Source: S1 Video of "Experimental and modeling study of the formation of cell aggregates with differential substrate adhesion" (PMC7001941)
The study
The authors seed glioma cells of two lines (F98 from rat, U87-MG from human) on soft poly(ethylene glycol) hydrogels with a stiffness close to that of brain (about 300 Pa), film them, and compare the recordings with mathematical models. Some gels contain poly(L-lysine), which makes them adhesive to cells; others do not.

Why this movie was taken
It is the example recording for the F98 line, beginning soon after the cells were deposited on the gel. Single panel, differential interference contrast (DIC), 10x water-immersion objective, no fluorescent marker; grey levels show relief-like contrast, not a reporter. Cells are kept under controlled temperature, humidity and CO2. One picture per minute, covering the first 400 min (400 frames). No clock or scale bar is printed; the paper gives a mean F98 cell diameter of 13.2 µm. The caption does not say whether this gel is adhesive or non-adhesive, nor the seeding density.

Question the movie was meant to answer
How do F98 cells behave on the soft gel over the first hours after seeding, individually and in relation to one another?

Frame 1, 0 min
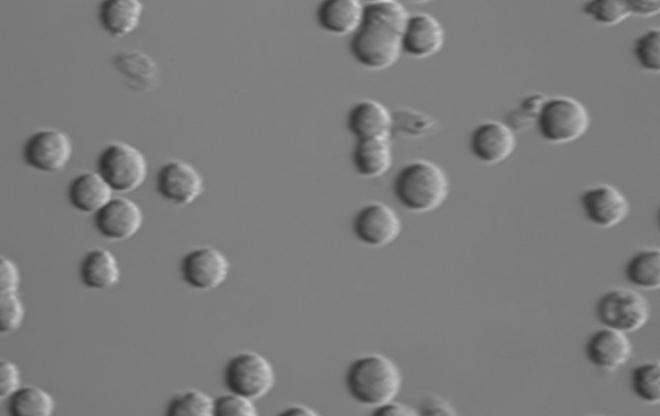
F98 cells are rat glioma cells, and detaching them for seeding typically strips them of their substrate attachments, so cortical actomyosin tension pulls each one into a sphere. To move again, a cell would normally engage adhesion receptors such as integrins, push out actin-driven protrusions and pull against the substrate. A gel of about 300 Pa gives little resistance, so adhesions mature poorly and spreading is usually limited. Cells that touch can also bind each other, probably through cadherins. The movie therefore tests a balance: whether cells grip the gel and disperse, or hold each other more strongly and gather into aggregates.

At the start, nearly all cells are still rounded, with smooth or slightly bumpy outlines and no clear lamellipodia, as expected soon after deposition. Many sit alone, while others already touch in pairs and small groups, including a trio and a tight cluster at the upper edge. A still frame cannot tell whether these contacts are adhesive, chance landings, incomplete dissociation or, for the closely joined pair, a recent division. Cell size varies, perhaps with cell-cycle stage. One cell has a coarse, pitted interior and may be stressed or dying; the few faint, flattened bodies are probably dead-cell remnants, although the tapered one beside the pair could be a thinly spread cell.

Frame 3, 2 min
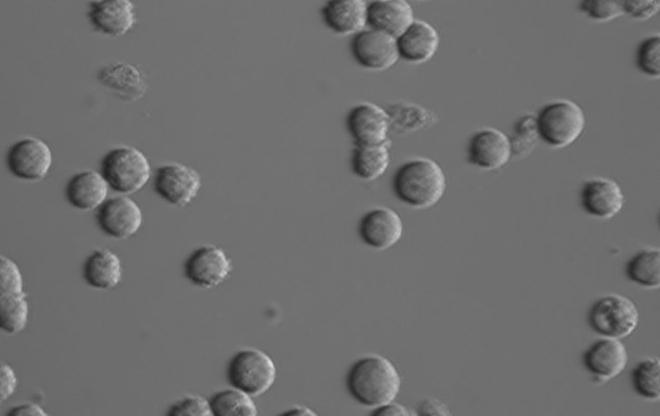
The F98 cells are still round and barely anchored, but their surfaces are active. Several singles and pairs carry fine, irregular fringes that differ from minute to minute, probably small blebs or actin-rich microvilli and ruffles drawing on surplus membrane. The picture also sharpened after the first minute, so the earlier smoothness was partly defocus, and onset of this activity cannot be dated. No cell has spread a lamellipodium.

Grip on the gel looks weak: the isolated cell left of the trio shifted by nearly half a diameter without elongating, while others moved less and in different directions. That suggests rolling or jostling by fluid more than crawling. The tapered body swung away and back while staying beside the pair, so it is more likely tethered debris than a spread cell, as I suggested earlier.

In the upper cluster, the right-hand cell moved into a more compact arrangement. Contacts in the trio also persist, consistent with adhesion but not yet proof of it.

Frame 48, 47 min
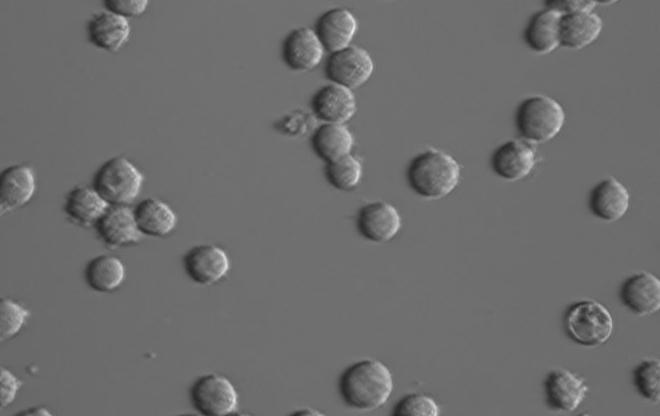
The F98 cells are now gathering through contacts that hold but can slide. One member of the upper cluster swung down onto the close pair by about 24 to 32 min, joining the two groups into a six-cell chain. The trio captured its isolated neighbour by 10 min, opened into a string, then folded into a compact foursome by 47 min. To the right, two cells with flattened, probably dead, remnants lodged between them stayed a cell radius apart until 46 min, then closed on each other at 47. Cells that exchange neighbours without scattering are probably adhering, perhaps through cadherins, while cortical contractions and small protrusions shift them past each other. Not every contact lasts: the cell below the pitted one separated by 4 min.

Several singles stayed within about half a diameter while clusters rearranged farther, so bulk flow is unlikely to explain the gathering, weakening my earlier fluid-jostling reading. Singles still alternate between smooth and fringed surfaces, and none has clearly spread on the gel. The pitted cell has become coarsely vacuolated and remains unattached to others, consistent with worsening stress or death.

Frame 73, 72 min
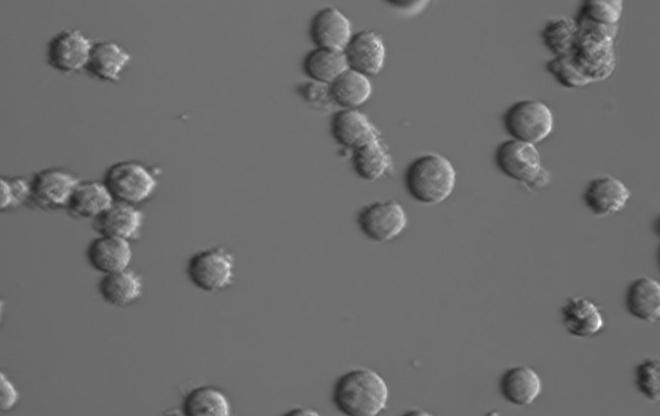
The F98 cells' contacts act as movable hinges, so aggregates grow while their shape keeps changing. In the left foursome, one cell rode up onto its neighbour between about 55 and 68 min, then came down as the group opened into a branched chain, so compaction at 47 min was only temporary. The group also gained the neighbour to its left by about 64 min and the single below it by 72 min. Climbing suggests that cells hold each other more firmly than the gel, probably with cortical contraction driving the movement.

In the right-hand pair, the smaller cell probably engulfs one of the flattened remnants. A curved rim lies against its flank from 50 to 55 min, moves inside the cell's outline at 56 to 57, and becomes a round, vacuole-like inclusion by 63 to 72, while a fainter remnant stays outside. Tumour cells can phagocytose without being professional phagocytes (PMC6695441), but a remnant lying on top would look similar.

The central chain folded its upper four cells together. Its lower two ruffled or blebbed intensely from about 55 min, and their link to the rest narrowed, perhaps to a gap. The upper-right group grew and piled up. The pitted cell shrank abruptly at 48 min and crumpled, so it is probably dead.

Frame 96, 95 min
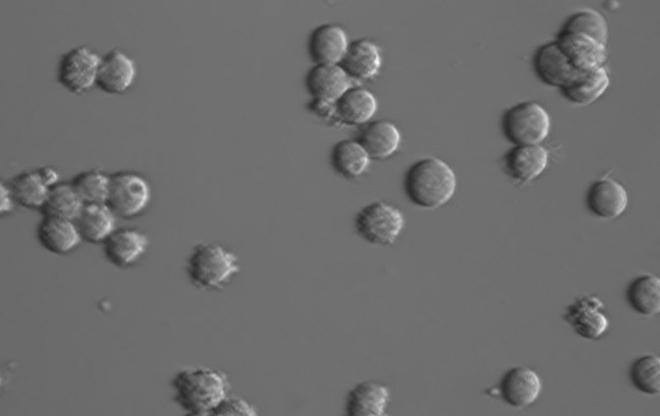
The F98 cells are turning open chains into compact sheets by swinging around their contacts. In the left group, the middle cell of the hanging arm rotated onto its neighbours by about 84 to 87 min, while the end cell stayed attached and was carried sideways. A blebbing cell on the left was drawn in close too, so the branched string closed into a seven-cell cluster. Gaining contacts without losing the group suggests adhesion (perhaps cadherin-based) ratcheting contractile rearrangements, although a later reopening remains possible.

In the right-hand pair, the smaller cell's round inclusion fades and the last remnant beside it is gone by about 80 min. That fits engulfment and breakdown, or the remnant simply coming loose.

Surface activity looks reversible: the central chain's lower two cells smoothed by about 80 to 95 min and remain beside the upper four, so their earlier ruffling was not a sign of death or departure. The upper-right cells also smoothed and overlap like stacked lenses.

Two cells, one single and one paired, now extend hair-like processes, probably filopodia or retraction fibres, yet no cell spreads. A visitor near the central chain's top at 80 min left without joining, so proximity alone does not guarantee capture.

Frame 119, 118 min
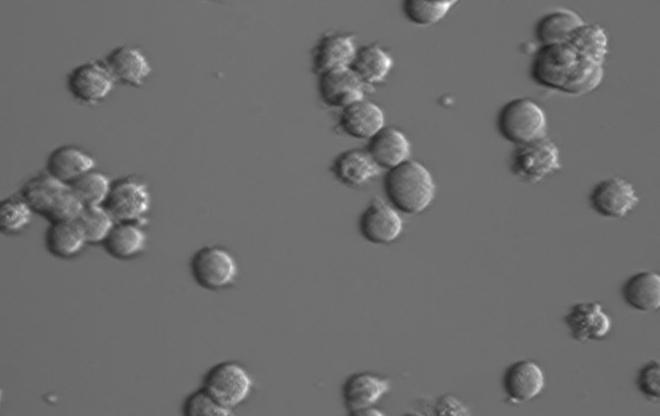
The F98 aggregates are still recruiting at close range, and capture ends abruptly. In the central chain, the large single cell waited beside the fifth cell across a narrow gap until 114 min, then closed it by 118 min. The smaller single below smoothed and now touches or nearly touches the large cell. Such a fast final step suggests that brief protrusions or cortical shape changes make first contact and adhesion then holds it, though no pulling tether is resolved.

Higher in the chain, cells overlapped and reopened as contacts slid. The left group took in a cell from its left by about 103 min and stacked some members, while the upper-right group rounded up further. Contractile tension across adherent cells could drive this compaction. The upper-left pair swung repeatedly without parting, supporting a hinge-like bond.

The far-right single kept its hair-like processes until about 113 min and was twice drawn into a point, at 105 and 112 min, before rounding and fringing by 115. The processes may therefore grip the gel and bear tension, but not firmly enough for the cell to spread. The isolated crumpled cell still extended and withdrew lobes, so it may be dying rather than inert.

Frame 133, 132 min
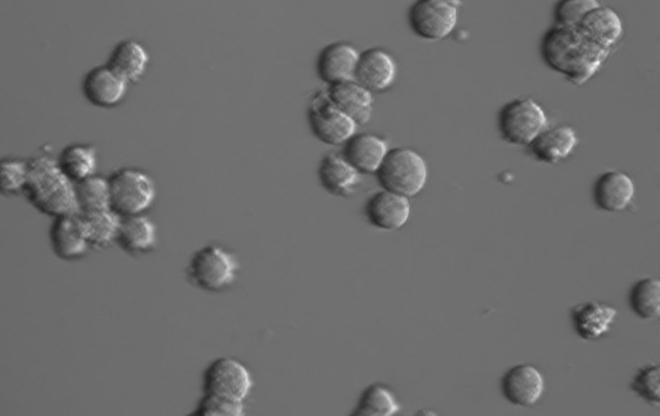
The F98 aggregates are mainly remodelling from within, as neighbours keep their grip while rolling around one another. In the central chain, the fourth cell swung outward and up against the third from about 125 min. Their shared border grew irregular, with small lobes, and the cells partly overlapped by 132 min, while the fourth stayed at least close to the fifth. Local blebs or protrusions may be extending this contact under cortical tension. The smaller cell below the large one now sits firmly against it from about 120 to 123 min, settling the doubtful contact I noted at 118 min.

Both right-hand and upper-left pairs pivoted without parting. The left group's members ruffled strongly from 123 min, blurring their borders, and the edge cell now lies against them. The upper-right group briefly tapers at one corner, so its compaction is not static.

Surface activity switches cell by cell: the far-right single smoothed, while the lower-left single became fringed only at 132 min. No cell has spread on the gel.

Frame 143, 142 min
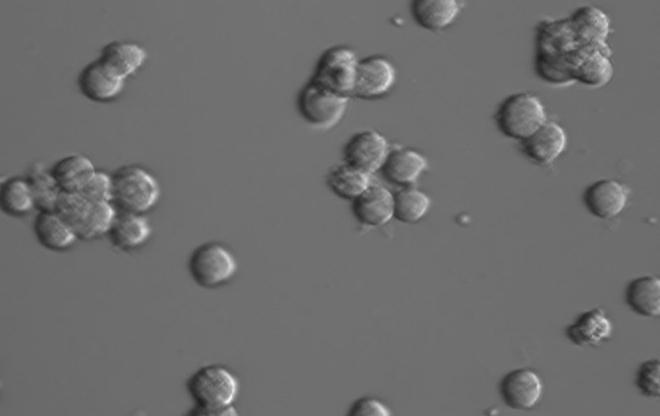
The large F98 cell in the central chain divides, so this aggregate now grows by proliferation as well as capture. The cell is still round at 137 min, elongates by 139, narrows at its middle by 140 and forms two bodies by 142 min. This speed fits spindle-driven anaphase elongation followed by constriction of an actomyosin ring, so its large, smooth, round form was probably at least partly mitotic. The daughters, each roughly four-fifths of the mother's diameter, stay beside their old neighbours, which close into a five-cell ring. Neighbour contact and weak spreading therefore do not block division.

The fourth cell swung away from the fifth by 134 min, splitting the former chain in two. Above that gap, the third cell ruffled and slid onto the upper pair by 140 to 142 min, again favouring neighbours over gel. The left group drew in its outer arm and compacted, while the upper-right group became more lobed as cells rearranged.

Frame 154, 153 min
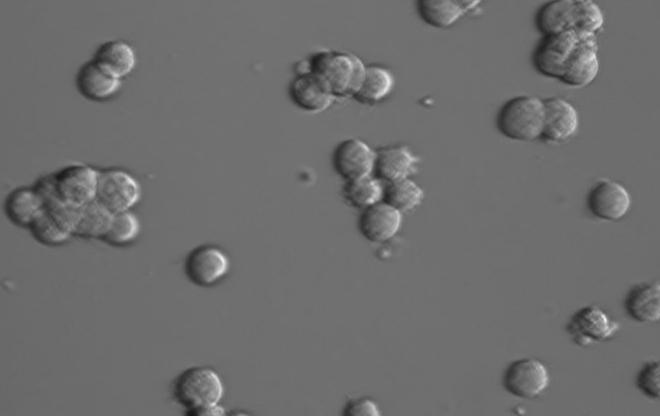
The F98 ring is closing its central hole by swapping neighbours. Its two right-hand cells, the new daughters, turned angular by 144 to 148 min, with blunt protrusions on their free sides. The lower one then moved inward against the fringed middle cell from 148 min, leaving a compact five-cell cluster by 153 min. Adhesion that lets contacts slide, with cortical contraction drawing cells together, would explain this closure. Both daughters became ruffled or blebbed; renewed cortical activity after division is possible, but their fringes resemble those of other cells. Their angular shapes last longer than the far-right single's brief points, especially in the upper daughter, so this is the clearest polarity so far, yet neither spreads.

Elsewhere, the single-file borders of the upper group gave way to stacking, and its lower cell swung outward but held on. A rod beside it from 148 to 151 min may be a protrusion or captured debris. The right-hand pair also pivoted without parting. A cell at the lower edge of the field ruffled intensely at 146 to 148 min, then smoothed by 151, again showing that this activity is reversible, while the isolated left single stayed smooth.

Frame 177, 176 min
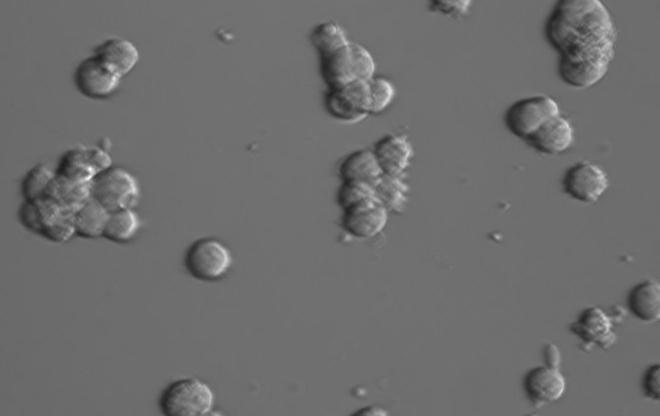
A second F98 cell divides, this time in the right-hand pair. Its large, smooth member is one round body at 164 min; by 166 to 167 a cleft crosses it, and two smaller overlapping bodies are left by 168, with no neighbour joining. That speed fits cytokinesis, here partly hidden by overlap. As in the ring, the daughters stay against their old neighbour.

Just before, at 159 min, the pair's smaller cell sent a thin process to the far-right single, spanning the gap between them. It had gone by 160, and the single was not pulled in, so a brief filopodial contact does not ensure capture.

The ring's daughters stay intensely fringed on their free sides while the five cells flatten together. This suggests that contact damps cortical protrusion, but the ring's fringed middle cell shows the rule is loose.

The left group drew in its outer cell by about 164 min. The upper-right group rounded, bulged at 172, then recompacted, as contractile tension across adherent cells would do. The upper group lengthened from 168, extending a tapered arm ending in a small knob, perhaps a cell squeezed out or a large protrusion. A blunt finger on the lower-right single appeared at 175 min, either a protrusion or captured debris. No cell has spread.

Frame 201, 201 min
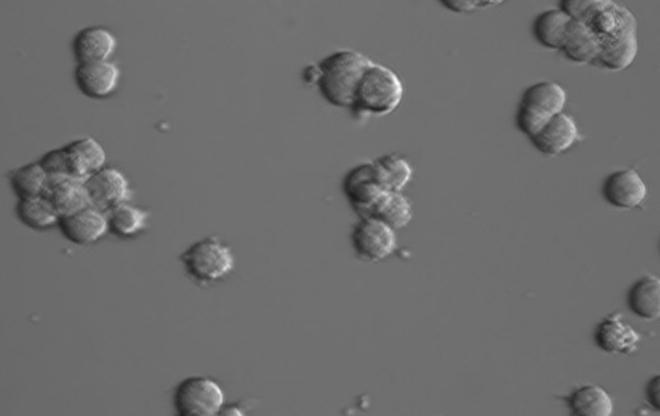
The F98 aggregates alternate between tight piles and open clusters, and each keeps most of its members, so compaction is reversible while cohesion lasts. In the upper group, one cell rolls over its neighbour by 180 to 188 min. Their outlines become nested, the cells separate again by 192, and the group is two broad, overlapping bodies by 201. This looks like stacking rather than engulfment. The tapered arm shortens, leaving only a small knob. Left-group cells merge optically at 188 to 192 min, then regain distinct borders; the upper-right group reopens similarly. Fluctuating cortical tension on sliding adhesions would probably produce such cycles.

In the former ring, the lowest cell becomes fringed by 188 min as its contact narrows, yet it stays attached, modestly supporting contact-damped protrusion. The right-hand group again shows three lobes at 201, so the daughters of its division have stayed with their neighbour. The finger on the lower-right single rounded into a bead by 180 min and was two small pieces by 185, favouring debris over a stable protrusion. The isolated left single ruffles only from 196. No cell has spread.

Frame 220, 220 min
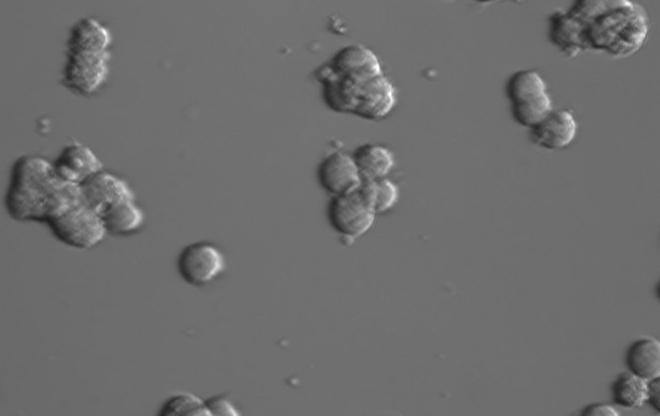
The F98 aggregates are again exchanging tight and open forms while their members stay attached. In the upper group, the smaller body rolled onto the larger and they became one round mass by 211 to 214 min. It reopened by 220 as apparently three bodies, so the two outlines at 201 probably hid a stacked cell. The right-hand trio unfolded into a chain by 211 without losing a member. In the left group, the end cell swung outward at 202 to 207, leaving a gap beside it, then lay back along its large neighbour by 209 to 213. In the former ring, the lowest cell rolled inward from 217, broadening its contact. Cortical contraction with sliding adhesion fits all four.

Contact does not reliably damp ruffling, weakening that idea: the upper-left pair met along a broad, smooth border at 204 to 207, then both cells fringed, as did the upper-right group. The left single smoothed.

The far-right single, with fine fringes reaching toward the trio at 205 but no lasting contact, slid off the field's edge from 211 while the two cells below it shifted the same way, suggesting local passive drift. The crumpled cell now touches its neighbours, so drift may also create contacts.

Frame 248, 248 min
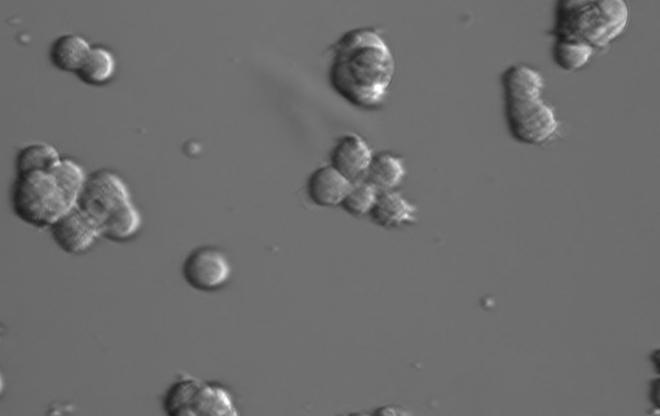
The F98 aggregates keep trading tight stacks for open forms by rolling cells around one another, and none visibly breaks up. The former ring shows four bodies in a square at 229 to 234 min, then five cells from 236, so one had probably been stacked. Its lower-right cell now fringes on its free side. The upper group does the reverse, nesting into one ovoid by 248. In the right-hand trio, the lower two cells folded together by 239, then pressed against the upper one. In the upper-right group, a smooth peripheral cell stood out on the flank at 234 to 238, then rolled along the margin as a lobe and bulged from the underside by 248: a cell circling its neighbours without letting go. Cortical contraction with sliding adhesion still fits.

The upper-left pair smoothed as its broad border narrowed, further weakening contact-damped ruffling. A spiky fragment drifted steadily past while nearby cells barely moved, so slow flow exists but does not drive their rearrangements. The lower-right cells moved almost out of the field, probably by drift. No cell has spread.

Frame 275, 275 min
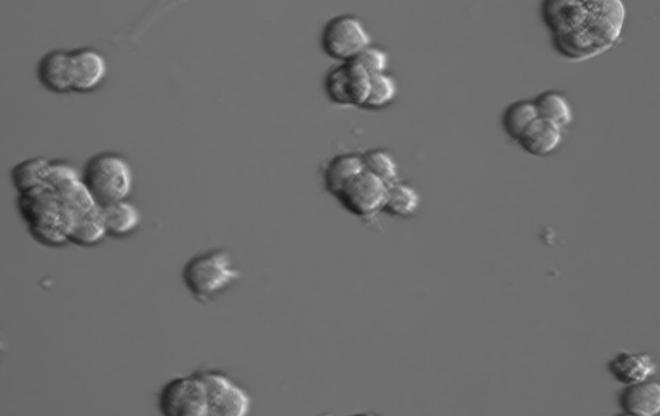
The F98 aggregates keep cycling between stacked and open forms. The upper group unstacks: a large, smooth cell pushes out at the top by 261 min, and the nested mass below resolves into at least three bodies by 275. That makes four or more, matching the four cells originally there, so hidden members explain the low counts without loss or division. The right-hand trio opens into a chain at 253 to 257 min, then folds into a triangle by 271, while in the former ring the fringed top cell rolls onto its left neighbour and only four outlines remain. Sliding adhesion with fluctuating cortical tension still fits. The upper-right mass reabsorbs its protruding cell by 257, and the upper-left pair broadens its contact.

The isolated single ruffles at 257, smooths by 261, then turns angular and spiky by 275 without travelling, so cortical activity needs no neighbour and gains little traction. The crumpled cell and a rounded neighbour reappear by 266, so their earlier exit was not one-way drift.

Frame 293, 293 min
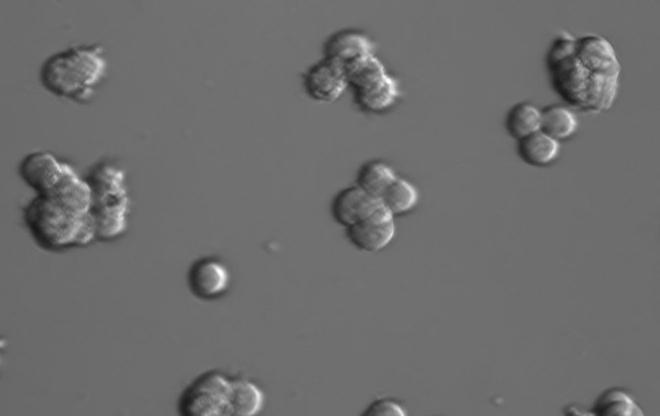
The F98 aggregates keep remodelling by rolling, and one whole cluster now moves toward another. The upper-right mass shifts by more than a cell diameter toward the nearly stationary trio, touching or almost touching it by 285 min. Its blurred dome resolves into distinct cells at the same time. Coordinated rolling or local flow could carry it, but neither is proved, and adhesion to the trio is untested.

In the left group, the large smooth cell with a small internal pit turns into two overlapping bodies: it is one round outline at 275, a second disc covers it by 277, and a crescent and a pitted body are distinct by 281 to 284, before both become fringed in a lobed column. A division tilted out of the plane is possible, but no furrow is resolved, and a hidden cell sliding out would look the same.

The former ring reopens a central gap at 281 to 284, then its left and lower cells press together and close it by 290. In the upper group, a cell swings outward from about 279, leaving a bent chain. The upper-left pair nests from 278, then becomes one heavily fringed mass by 288 to 290, showing again that contact need not quiet the cortex. The isolated single retracts its spikes and is smoothly round by 287, still unspread.

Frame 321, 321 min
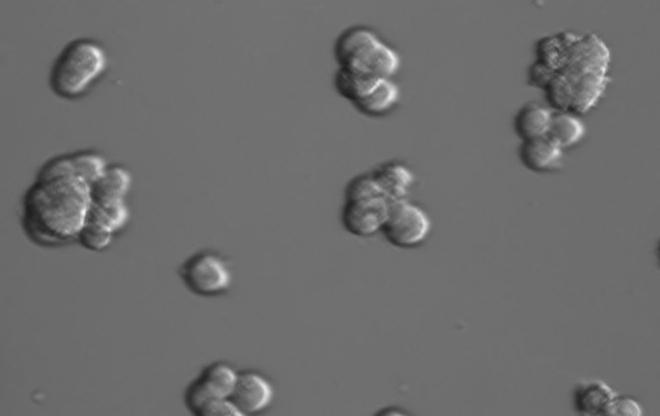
The F98 aggregates keep folding and reopening, and in the left group the loose parts close up. Its upper cell fringes by 305 min, then folds down by 311 to 316, bridging the large mass and the right-hand column into one rounded cluster. That column had looked like two rounded bodies by 298 to 302, but it already held the small cell below the large one, so two bodies do not support the division suspected earlier. Three show at 317 to 321, as expected if the large cell divided, though unstacking would look the same.

The former ring forms a square by 307, then its large lower-right cell pivots outward by 312 yet stays attached. The upper group rolls its left cell inward and shortens into a compact column. Cortical tension acting on sliding adhesions still fits both.

The upper-right mass and the trio stay touching or nearly so while each changes shape, modestly favouring adhesion, but they do not merge. The mass ends heavily fringed. The upper-left cells do the reverse, separating into a smooth pair by 295 and broadening their contact by 321. The single ruffles from 316 without travelling or spreading.

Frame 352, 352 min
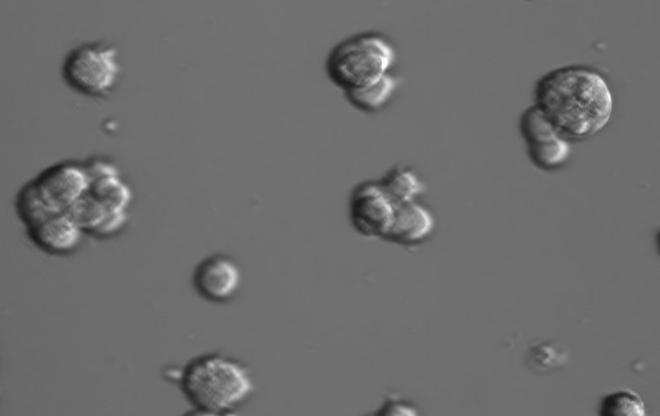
Two F98 aggregates now fuse, as the upper-right mass climbs onto the trio. They touch along a narrow front until about 331 min, overlap from 337 to 342, and by 347 to 352 the mass covers the trio's right-hand cell, leaving two members exposed. The contact I called untested therefore probably was adhesive. Cell-cell adhesion outcompeting grip on the gel, with cortical tension reducing free surface, would explain this and the mass's change from a ragged, lobed form to a smooth-edged dome. Whether cells actually mix is hidden by stacking.

In the former ring, the lower-left cell swings outward by 331 to 337, then rolls back onto its large neighbour by 352. The left group instead reopens into distinct cells, and the upper group nests again. The upper-left pair fringes from 326 and ends as one round, presumably stacked body.

A fragment reaches the upper group at 331 to 337 but drifts away, so contact alone does not ensure capture. The single smooths again without spreading.

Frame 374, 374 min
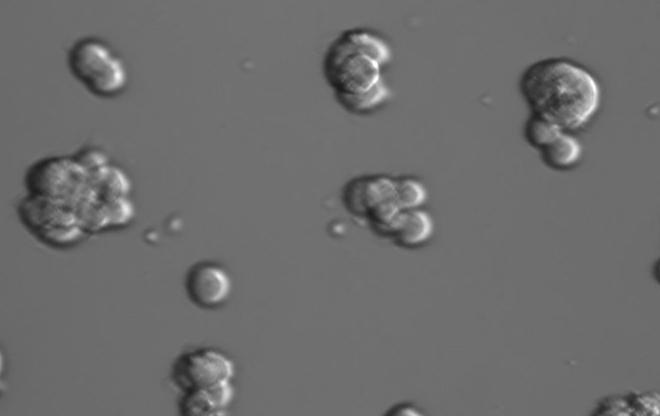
The fused F98 aggregate at upper right holds together while reshaping, so the merger now looks adhesive rather than a chance overlap. A rounded cell bulges from the dome's lower edge by 356 to 359 min, perhaps the trio member hidden at 352, and the mass lengthens. By 370 to 374 the bulge is drawn back and the dome is smooth again. The two exposed cells swing beneath it like a hinged tail without being absorbed. Cortical tension rounding the mass, with sliding cell-cell adhesions, would explain this, though mixing remains hidden.

The upper-left body turns from fringed to smooth by 367, then shows two lobes by 374, supporting the stacked pair I presumed. The lower-left mass likewise opens into at least three bodies by 359 to 363, then restacks. In the former ring, the fringed cell smooths and five bodies appear by 374, while the upper group spreads into a crescent and the left group recompacts after a notch at 363.

The single briefly ruffles but still neither travels far nor spreads.

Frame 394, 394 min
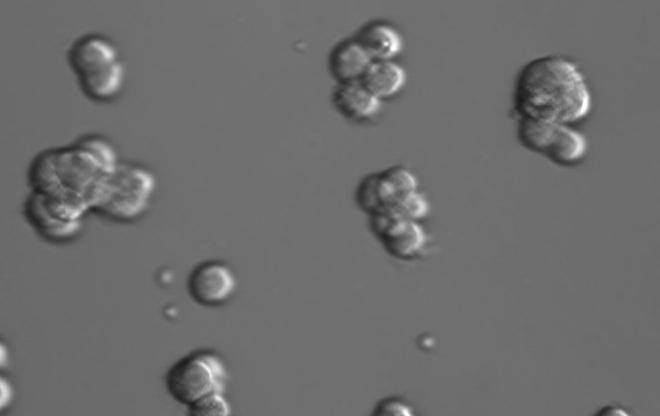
The F98 aggregates stay cohesive but fluid to nearly the end of the recording. The upper group gives the clearest proof: its crescent unfolds from 377 min and by 394 shows four separate cells, matching its original number, so the low counts came from stacking. In the fused upper-right mass, a cell or lobe bulges from the side by 381 to 387, then is drawn back by 391 to 394 while the two tail cells stay attached. Cortical tension on sliding adhesions probably drives both.

Cohesion is less even in the left group, whose right-hand cells move outward from 381 and gather into a lobe on a narrowed junction, without separating. The former ring lengthens as its lowest cell swings beneath, ending with fine processes on its free side; a fragment touching it at 381 to 387 drifts away.

The single remains round and almost in place. Over these hours, cells have held one another far better than they have spread on the gel, though this cannot identify the gel type or adhesion molecules.

